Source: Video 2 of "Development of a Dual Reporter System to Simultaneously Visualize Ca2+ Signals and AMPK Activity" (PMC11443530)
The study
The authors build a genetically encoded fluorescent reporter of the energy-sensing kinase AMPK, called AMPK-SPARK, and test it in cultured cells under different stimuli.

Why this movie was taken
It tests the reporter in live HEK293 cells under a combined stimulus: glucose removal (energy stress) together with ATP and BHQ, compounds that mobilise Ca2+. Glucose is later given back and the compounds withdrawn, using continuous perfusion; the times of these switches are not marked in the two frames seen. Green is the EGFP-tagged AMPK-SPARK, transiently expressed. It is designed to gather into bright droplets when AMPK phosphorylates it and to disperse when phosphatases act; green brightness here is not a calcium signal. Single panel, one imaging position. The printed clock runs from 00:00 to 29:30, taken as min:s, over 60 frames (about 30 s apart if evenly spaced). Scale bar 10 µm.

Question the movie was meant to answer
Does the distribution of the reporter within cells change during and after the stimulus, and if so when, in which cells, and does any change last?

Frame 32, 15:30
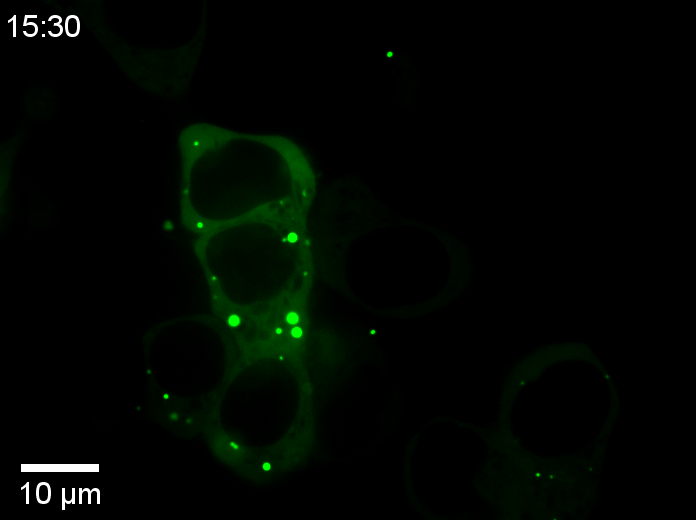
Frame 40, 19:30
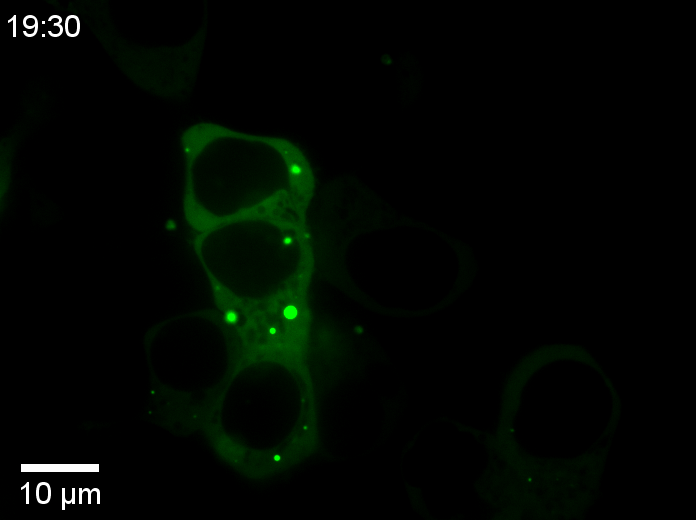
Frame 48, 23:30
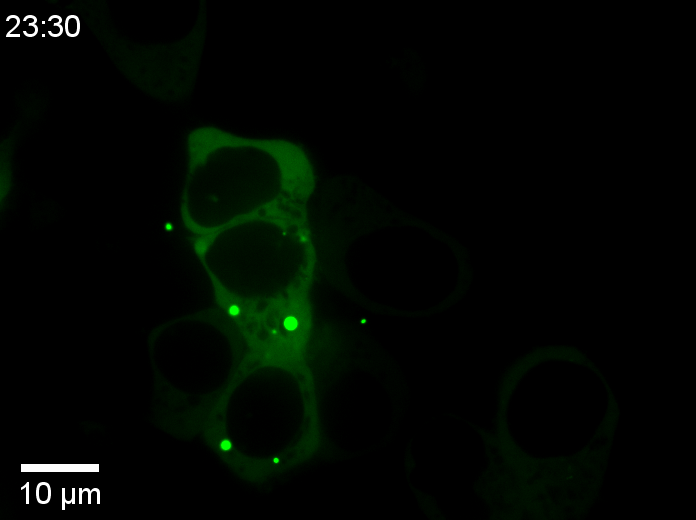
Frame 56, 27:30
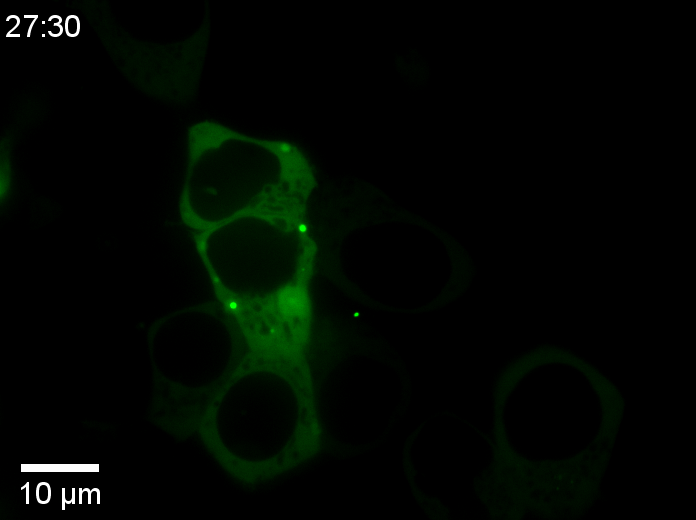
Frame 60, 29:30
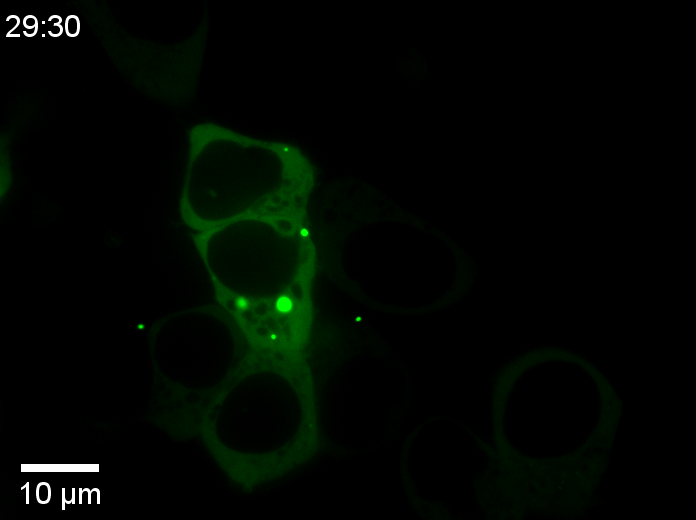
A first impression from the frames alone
A small reporter-positive body appears inside an otherwise reporter-excluding nucleus and persists to the end. Seen: at baseline and during the stimulus this nucleus looks evenly dark. A very faint speck can be made out around 18:30-19:30, becomes clearer at 21:00-21:30, and is a small, irregular, slightly elongated body in nearly every sampled frame from 24:00 to 29:30. It keeps its place in the nucleus and does not round up or brighten like a cytoplasmic condensate. The notes do not mention it. Established: cytoplasm can enter nuclei through invaginations of the envelope (nucleoplasmic reticulum), which in cross-section look like isolated spots. Inference: because the same nucleus shows a deep cleft at 17:30, the body may be a tubular invagination filled with cytoplasm and cut by the focal plane. Alternatives are a small amount of reporter entering the nucleus and binding a nuclear structure, or a fold above or below the plane. If it is an invagination, Ca2+ or energy stress may have left a lasting change in nuclear shape.

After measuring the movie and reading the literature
Cytoplasm-like spot appears inside a cell nucleus
In one of three bright kidney cells a small spot, no brighter than the cell's own cytoplasm, came into view inside the nucleus late in the recording and stayed (a fainter one appeared in a second cell); it is probably an ordinary fold or tube of cytoplasm poking into the nucleus, and a similar spot is seen in one of three bright cells of another movie before any treatment.

AMPK-SPARK is largely excluded from HEK293 nuclei, so a green body within one could mean reporter entry, a droplet, or cytoplasm pushed in by the nuclear envelope. The deciding test, a z-stack with an envelope marker, does not exist here; what follows on cause is inference from one plane.

The reader's spot is genuine. It is undetectable in frames 30-35, appears at frame 36 (17:30) and is present in 25 of 25 later frames; averages of aligned nuclei show nothing earlier. The lower strong expresser gains a fainter one from about frame 32, making 2 of 3 strong expressers.

The spot resembles cytoplasm. Contrast climbs from 17% to at most 73% of the nucleoplasm-cytoplasm step and never passes cytoplasm. It is about 0.4 by 0.6-1.0 µm. It arises in the frame of deepest nuclear clefting. A fold or tube of envelope with cytoplasmic core is the best explanation (about 70%). Two measurements weigh against it: the spot lies 3.1-3.6 µm from any in-plane cytoplasm, so it is not the visible cleft, and 425 of 505 compact cytoplasmic maxima are also dim, so dimness alone does not rule out a small droplet.

The wider suggestion, that Ca2+ or energy stress left a lasting change, is not supported. In Video 3, 1 of 3 strong-expresser nuclei has a spot before any drug: averaged z 11.8-15.6 against at most 2.9 at null positions. Another appears there near the end. In Figure 2C the one cell shown with phospho-null reporter has streaks inside its nucleus from time 0. In Position 1, under the same stimulus, 0 of about ten nuclei per frame show one, although faint spots could be missed. Figure S7A, again the same stimulus, shows none in its one cell.

Formation at 17:30 and movement into plane cannot be separated. Brightness changes of the two spots co-vary modestly (r=0.49; detrended r=0.38, p=0.065), and haze over the upper nucleus changes beforehand, so focus or nuclear movement is a live alternative.

The passages of the paper that I read do not mention nuclear structures. Cytoplasm-filled nuclear tubes, often vertical on coverslips, are established (PMC9243388); drug-induced ones in another study took hours (PMC5547041). This is a real but ordinary example, useful mainly as a caution when counting droplets.

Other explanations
1) A small reporter droplet, in the nucleoplasm or in an invagination: about 13%. For: isolated and compact; dim maxima are common in the cytoplasm, so dimness does not exclude it. Against: elongated, and it gains contrast while cytoplasmic droplets dissolve. 2) Reporter entering the nucleus and binding a nuclear body: about 10%. For: isolated, 3 µm from the cytoplasm. Against: Figure 2C structures are line-like; a change of the whole nucleoplasm could not be separated from haze. 3) A fold or process above or below the nucleus: about 6%. Against: short axis near the optical limit, while out-of-plane cytoplasm over this nucleus is broad and blurred. 4) Noise or compression: under 1%; present in 25 of 25 frames, moving with the nucleus.

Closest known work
Nearest: PMC9243388 (opened in passages), a review of the nucleoplasmic reticulum: type II invaginations have a diffusion-accessible cytoplasmic core, are confirmed by live imaging, and are often vertical in cells on coverslips, which would give spots in one plane. Same: content and geometry. Differs: membrane or lamin markers; no AMPK reporter or this stimulus in the passages read. PMC5547041 (opened in passages): drug-induced tubes in cultured cells over hours, with new lipid and lamin; our spot appears between two 30 s frames. PMC7083927 (opened in passages): HEK293T nuclear lipids are highly deformable; no live spots. PMC6929123 and PMC6351838: search abstracts only. What is left as new: one more example, in a HEK293 cell seen through a kinase reporter, with abrupt appearance in a single plane.

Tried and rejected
Automatic nucleus segmentation lost the upper nucleus after frame 47; the spot was tracked backwards from frame 60 instead. The free-running detector failed its injection test on Video 3 (0/26 at every contrast), so its list there is not used. In the main movie it recovers 13/44 at 0.3 contrast, so absence before frame 36 rests on aligned averages. An extracellular speck as focus gauge failed: the tracker found background. I first held that droplets are told apart by saturation and that the spot sits right beside the cleft; a check weakened the first (425 of 505 maxima are dim) and went against the second (3.6 µm), and I lowered the probability from 80% to 70%.

